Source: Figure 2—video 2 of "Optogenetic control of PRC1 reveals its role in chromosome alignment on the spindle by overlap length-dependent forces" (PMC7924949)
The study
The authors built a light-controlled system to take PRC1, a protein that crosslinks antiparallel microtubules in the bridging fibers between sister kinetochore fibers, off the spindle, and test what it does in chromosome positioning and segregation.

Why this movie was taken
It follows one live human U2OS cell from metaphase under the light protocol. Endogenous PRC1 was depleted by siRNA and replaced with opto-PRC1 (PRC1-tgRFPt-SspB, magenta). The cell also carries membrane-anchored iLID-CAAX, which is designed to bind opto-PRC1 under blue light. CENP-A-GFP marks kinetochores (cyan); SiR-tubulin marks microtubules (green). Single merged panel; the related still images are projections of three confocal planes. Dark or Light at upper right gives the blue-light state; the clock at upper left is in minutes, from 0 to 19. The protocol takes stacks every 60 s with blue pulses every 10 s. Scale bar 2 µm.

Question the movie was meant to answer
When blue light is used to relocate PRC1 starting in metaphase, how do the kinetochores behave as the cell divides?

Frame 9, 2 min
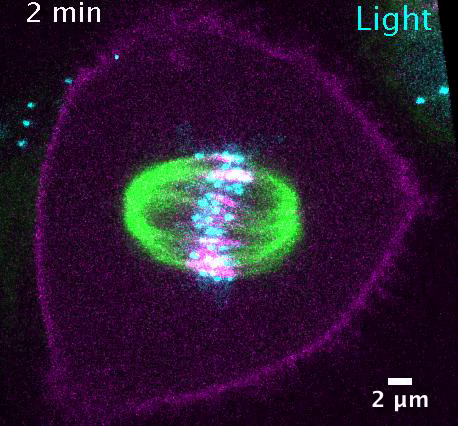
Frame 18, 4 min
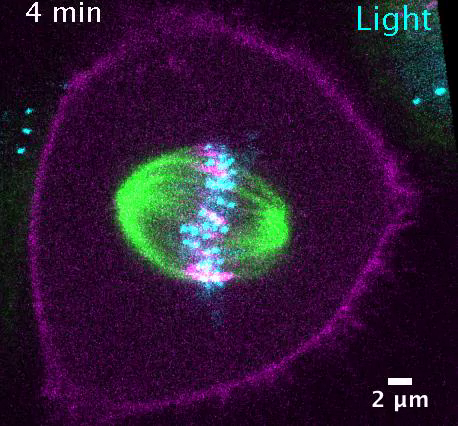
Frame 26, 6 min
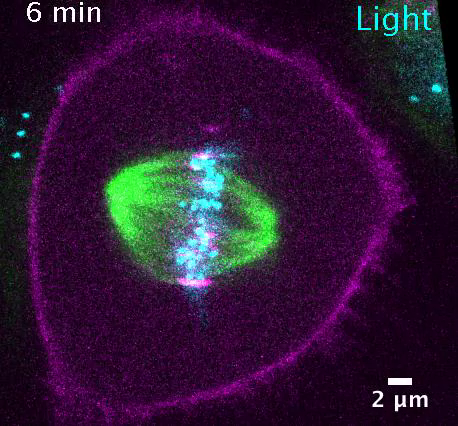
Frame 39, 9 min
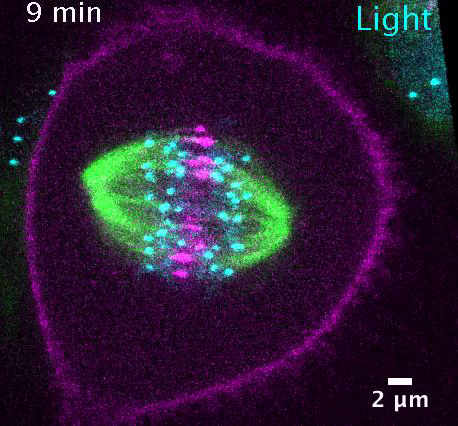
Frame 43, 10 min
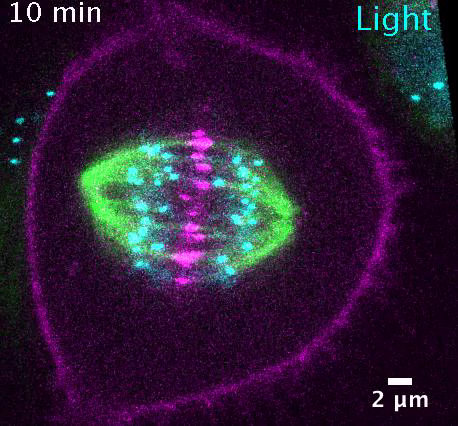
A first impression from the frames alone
The spindle changes from a rounded oval to a pointed diamond as bridging fibers lose PRC1, then rounds again when PRC1 returns. Seen: at 0-3 min SiR-tubulin outlines a bulging oval with broad, curved ends. From 4 to 8 min the outer bundles run straighter to pointed poles, most clearly in the half-spindle with the narrower pole, which becomes almost triangular. By 10-11 min, with PRC1 stripes back at the equator, the contour bulges again. The notes followed length and kinetochore spread and missed this. Established: bridging fibers push outward against sister k-fibers and help set their curvature. Inference: the shape change could be a mechanical readout of partial PRC1 loss that appears even though alignment does not worsen. In-plane rotation, out-of-plane tilt, pole focusing near anaphase onset and anaphase itself are alternatives.

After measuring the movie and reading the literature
Spindle turns diamond-shaped as its crosslinker is removed
In the one cell filmed, the rounded metaphase spindle straightened into a diamond while blue light removed PRC1, an effect the source paper already measured in ten cells; its later "re-rounding" coincided with anaphase and is not a clean reversal.

What could not be tested comes first. Only one cell is filmed here, in a three-plane projection. No control movie aligned to anaphase onset and no 3D stack is available, so the cause of the shape change in this cell rests on the paper's population data.

A metaphase spindle is rounded because its outermost k-fibers bow outward, and bridging fibers bundled by PRC1 are thought to hold that bow under compression. The first reader saw the oval become a diamond as light removed PRC1, then round again.

The first half is real in 1 of 1 cell. Over one-minute steps the fraction of its length-by-width box that the outline fills falls from 0.81 to 0.72 at 6 min, and the mean curvature of its arcs from 0.14-0.155 to 0.10 per um. The change is uneven: strong in the upper right arc, slight in the lower left. Length is constant, while PRC1 falls by more than half. PRC1 and shape decline together, but two trends in one cell cannot prove cause. Shape begins to recover at 7-8 min, before PRC1 clearly returns.

The second half needs correcting. The outline fills out at 10-12 min, but sisters have separated and the spindle has lengthened to 18.5 um. Pole-side arcs are still straight at 10 min (0.105 per um) and recover unevenly afterwards. Images show straight-sided caps joined by parallel midzone bundles. A control cell in the paper also has pointed poles in anaphase with PRC1 in place. Anaphase geometry is the likelier explanation, though no control anaphase was measured and one outline measure does rise above its starting value.

Figure 4-video 1 lets light end during metaphase. There the bow of the arcs falls and returns (0.114, 0.085, 0.132), but fill does not show it (0.800, 0.773, 0.786), spindle length changes by over 2 um, and the return coincides with rotation. I count it as a partial repeat in one cell.

The source paper reports the effect outright. PRC1 removal "straightened the k-fibers and thus made the spindle diamond-shaped", with curvature 0.134 to 0.081 per um in ten cells. Figure 4-figure supplement 1 plots contours, recovery in the dark, flat controls and unchanged length; Figure 4 shows thinner bridging fibers. The nearest earlier paper I opened predicted that thin bridges give diamonds, and a later one found the same after augmin depletion.

The reader's mechanical inference therefore fits metaphase but is not new. What is left is minute-scale timing in one cell and a caution: an anaphase outline should not be read as PRC1 rescue.

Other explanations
1. Normal pole sharpening around anaphase onset: about 15% as main cause, plausible contributor to the 6-8 min trough. For: left pole width 1 um from its tip falls 5.6 to 4.4 um; a control cell (Figure 1-figure supplement 1D, PRC1 retained) is oval at 0 min and has pointed poles in anaphase at 9 min (by eye, 1 cell). Against: decline begins 5-6 min before separation; the paper's metaphase controls stay flat.

2. Out-of-plane tilt or rotation: about 7%. For: 15 degree turn, width increase, asymmetric arcs. Against: apparent length changes under 3%; in-plane rotation cannot change outline. Not excluded without the stack.

3. Dimming or thresholding: under 5%. For: displayed tubulin falls about 145 to 124. Against: relative thresholds 0.2-0.3 agree and the straight edge is visible unsegmented.

4. For the re-rounding, true mechanical recovery with returning PRC1: about 20%. For: coincides with PRC1 return; outline sagitta rises. Against: coincides with sister separation; pole-side curvature lags.

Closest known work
PMC7924949, source, opened: same perturbation, readout, direction and similar size, with reversal in metaphase. Left over: one-minute timing in one cell and the anaphase outline.
PMC4728446, opened: proposes thicker bridges give curved spindles and thinner ones diamond-like; HeLa against PtK1, no light removal.
PMC9640188, opened: augmin depletion gives overly straight k-fibers and diamond-like spindles, citing both; different perturbation.
PMC6523234, opened: review of inferring forces from spindle shape.
PMC5845649, not opened, abstract opening only.

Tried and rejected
Fill at thresholds 0.35-0.45 failed in anaphase (mask kept one half-spindle, frames 41 and 46); joined halves in checks. The 0.4 threshold gives a discordant 0.78 at 7 min.
Lag between PRC1 and shape is uninformative: correlation 0.94 at lag 0, 0.93 and 0.77 at lags +1 and -1.
Figure 4-video 1 tests: sagitta/chord early vs late light p = 0.007, late dark vs late light p = 0.0007; fill p = 0.11 and 0.77. Points are successive minutes of one cell, so p values overstate the evidence. Fill even rises to 0.87 at about 5 min in light, against the claim.
Figure 3-video 1: no baseline, and its control spindle also looks pointed because EB3 fills the pole.

